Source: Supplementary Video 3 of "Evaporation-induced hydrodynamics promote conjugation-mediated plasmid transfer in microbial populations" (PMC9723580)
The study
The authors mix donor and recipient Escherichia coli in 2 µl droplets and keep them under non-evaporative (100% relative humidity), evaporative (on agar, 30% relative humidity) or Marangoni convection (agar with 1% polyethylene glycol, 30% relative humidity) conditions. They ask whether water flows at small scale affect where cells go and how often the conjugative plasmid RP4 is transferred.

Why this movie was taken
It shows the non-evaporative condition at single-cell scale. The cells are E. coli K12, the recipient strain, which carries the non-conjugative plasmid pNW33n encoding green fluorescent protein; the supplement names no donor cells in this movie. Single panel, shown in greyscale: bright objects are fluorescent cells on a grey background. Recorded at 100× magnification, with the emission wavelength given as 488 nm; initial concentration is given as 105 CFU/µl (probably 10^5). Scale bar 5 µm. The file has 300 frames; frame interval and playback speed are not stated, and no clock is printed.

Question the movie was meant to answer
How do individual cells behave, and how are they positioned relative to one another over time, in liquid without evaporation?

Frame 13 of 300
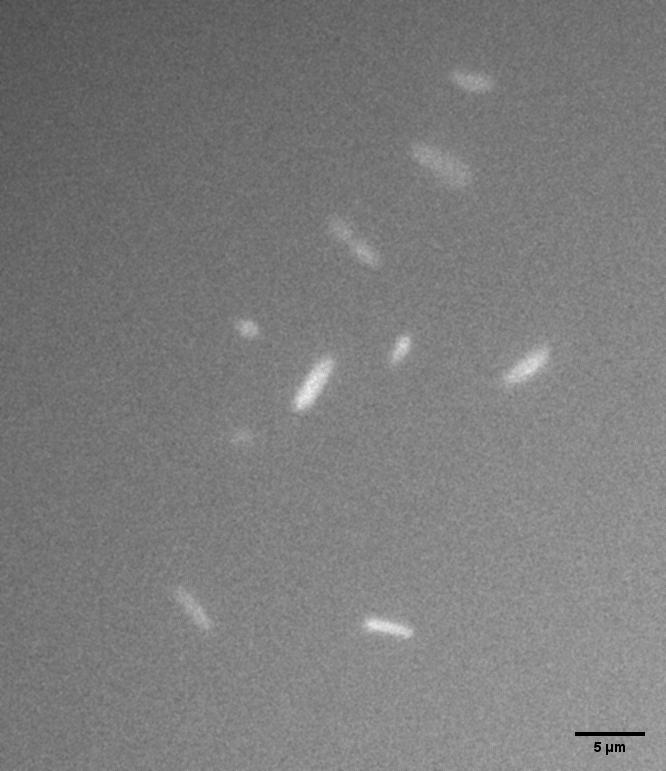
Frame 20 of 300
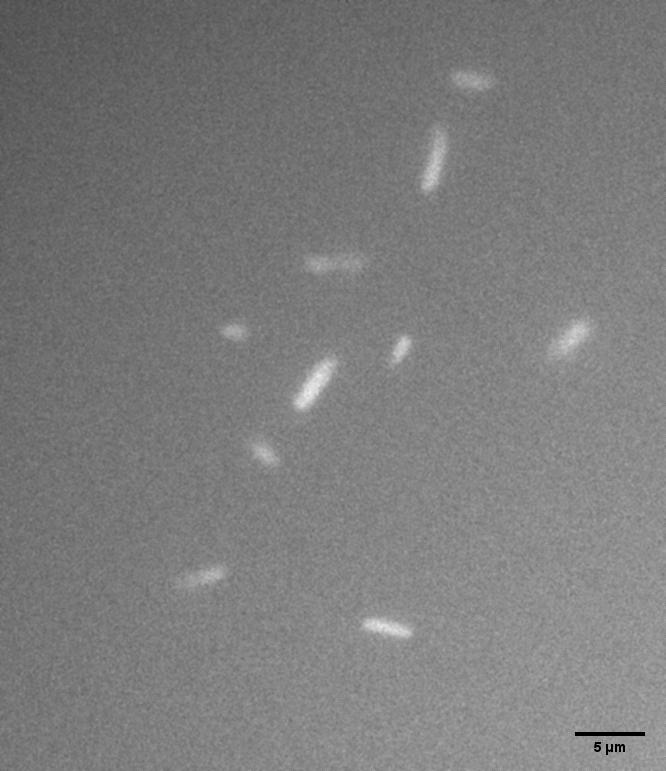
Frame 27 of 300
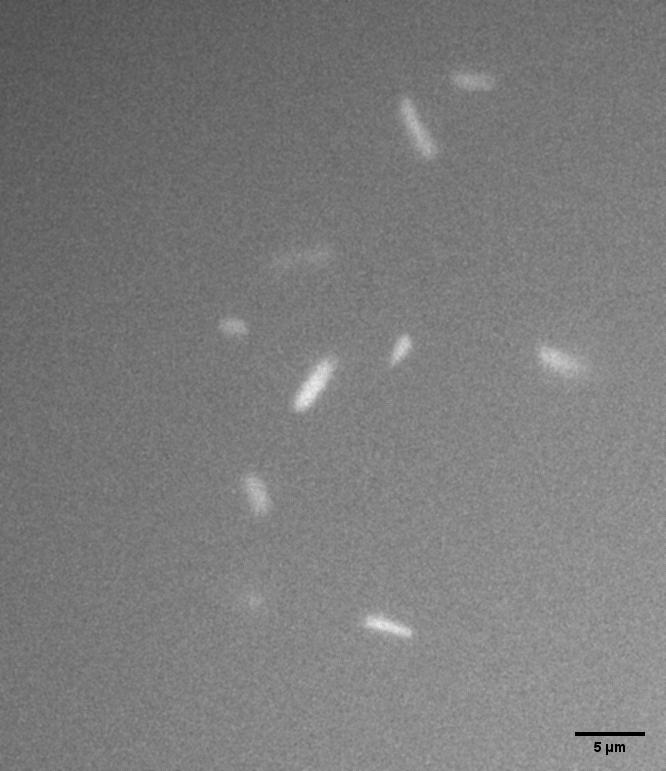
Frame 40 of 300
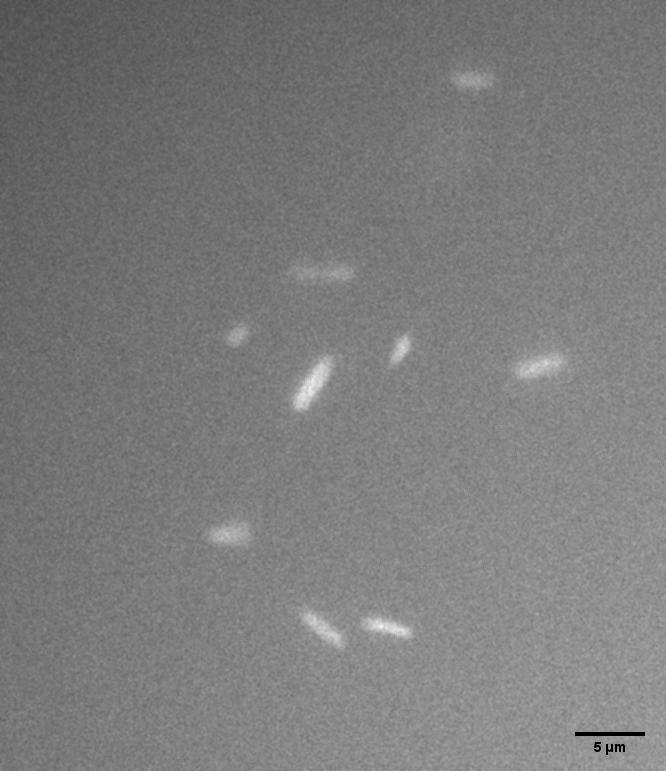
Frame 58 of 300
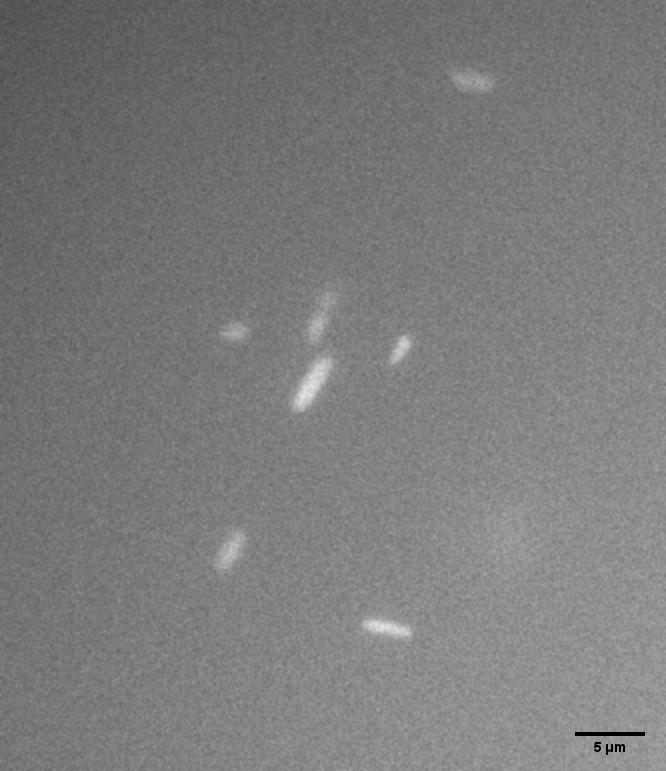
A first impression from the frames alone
Several free cells curve the same way (clockwise as displayed), although their headings differ. Seen in the frames: the lower-left rod heads up-left, then right, then down toward the lower fixed cell. Its body axis turns in the same sense through well over 90°. The recent arrival goes up, then right, then slightly down around the central rod. The newcomer goes right, down, left along the lower fixed rod, then up and up-right, making most of a large clockwise loop. These arcs have separate centres and different times, so a single vortex or drift is a poor fit. Established knowledge: a swimming E. coli near a boundary circles with a handedness set by its counter-rotating body and flagella, and the sense differs between solid and free liquid surfaces. Inference: a shared handedness would be evidence of flagellar swimming near one boundary. It would help separate swimming from flow without a frame interval, and would show that encounters happen in a near-surface layer. The evidence is not uniform: the newcomer curves the other way at frames 103-137 (partly while against the central rod), and the body turns of the upper and right-hand rods are mixed.

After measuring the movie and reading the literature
Two of eight swimming bacteria clearly curve clockwise
All eight free E. coli tracked in this one movie move as swimmers do, but only two clearly bend clockwise on screen and the five not picked out in advance show no shared bend, so a common handedness is not shown.

What cannot be tested comes first. This movie has no clock, z-position, known orientation or non-motile control, so no measurement here can show flagella, a boundary or which surface is involved.

The first reader saw several free E. coli curve clockwise on screen. I followed eight cells in nine path segments; the stage is steady and no frames repeat. Two of the three named cells do curve clockwise throughout: the lower-left rod by 215 degrees over 22 um, and the recent arrival by 231 and then 132 degrees. The newcomer is mixed: +144 degrees in frames 163-200, mostly from slow reversals, but 119 degrees clockwise in its fast runs over 163-226. Body axes mostly jitter back and forth.

A shared handedness is not shown. Over all free frames the test fails (cell p=0.55; simulation p=0.27). Because tumbles add noise, I then kept fast runs, a choice made after that result. Five of eight cells are net clockwise, but only two strongly. The pooled bend is 4 degrees per um (CI 1.3-6.5; block p=0.003), yet cell-level p is 0.12 and the five unnamed cells average zero, with too little path to exclude the same bend. The bias does not fall when frames near other cells are removed, so deflection by fixed cells is not the main cause.

Swimming is better supported. All nine segments outpace Brownian spreading and align body with fast motion, above a shifted control. Concurrent cells share no mean direction, although two of twelve pairs move alike.

Near-surface circling stays an inference. The implied radius, about 15 um, resembles published circles. But the bend lies more in the blurrier frames than the sharper ones, some cells appear end-on, and the newcomer moves in and out of focus. Opposite circling at solid and free surfaces is long established.

The other two movies show flow-driven droplets at 10x. One has no curvature bias; the other has a clockwise one within a flow, a reminder that a shared sense on screen need not mean swimming.

The paper states that cells actively move and draws random motion; I found no curvature in the parts read.

Conclusion: ordinary active swimming, already stated by the authors, with a clockwise lean carried mainly by two of eight cells, as likely chance and selection as biology. More cells, a clock, known orientation and a non-flagellated strain would settle it.

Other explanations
For the shared CW lean:
1. Chance plus selection, about 50%. For: hold-out -0.0 deg/um, cell p 0.12, all-frame p 0.27-0.55. Against: block p=0.003, and 0 of 300 achiral simulations as low as -3.8 deg/um in fast runs; both ignore selection and the later choice of fast runs.
2. Deflection by fixed cells, about 10%. For: the lower-left rod bends 1.9 um from the lower fixed rod and the newcomer comes within 1.5 um of it. Against: the bias does not fall when frames within 3.2 um of other cells are removed.
3. Vortex or drift, about 5%. For: two of 12 pairs with cosine near 0.5; a CW bias also appears in flow-driven Video 2. Against: mean cosine -0.03, steady stage.
4. Brownian motion, under 5%. For: axis jitter. Against: MSD growth.
5. Tracking artefact, under 5%. Against: unbiased simulations. Open: identity at the A/B close pass, frames 25-33, was checked by eye only.

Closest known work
Nearest: PMC5822344 (opened): E. coli at an air-liquid interface swim in circular arcs joined by tumbling cusps, mostly counterclockwise (14% CW), mean R 24.4 um; it cites CW swimming at solid surfaces. Same: arcs, pauses and reorientations. Differs: known interface and clear handedness. Nothing established is left as new here; a droplet with an unknown boundary is only a weaker setting.
PMC4438609 (opened): simulations, CW at no-slip walls and CCW at slip surfaces. Same proposed mechanism.
PMC13078776 (opened): E. coli CW seen from above a solid surface, peak radius about 10 um over 382 tracks. Similar radius.
PMC6739365 (opened): E. coli near a surface with obstacles, 11 um/s and 0.8 rad/s (about 14 um by division). Similar radius; obstacles alter paths.
PMC9723546 and PMC10444754 (opened for keywords only): droplet or evaporation plasmid papers, no match for motility words.
PMC11730352 (search result only): flagellar rotation and pLS20 conjugation in Bacillus.

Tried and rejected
Apparent steady rotation of the small fixed cell at (243,326) after frame 240 (about -38 deg/frame): rejected, because position and axis angles disagree after frame 110 and it flips side to side between sampled frames, so its sense is under-sampled.
Frame interval from speed or rotation: rejected, no independent time scale.
Turning over all frames including slow ones: kept as a result against the claim, dominated by reversals.
Other movies as controls: flow-dominated, different scale.

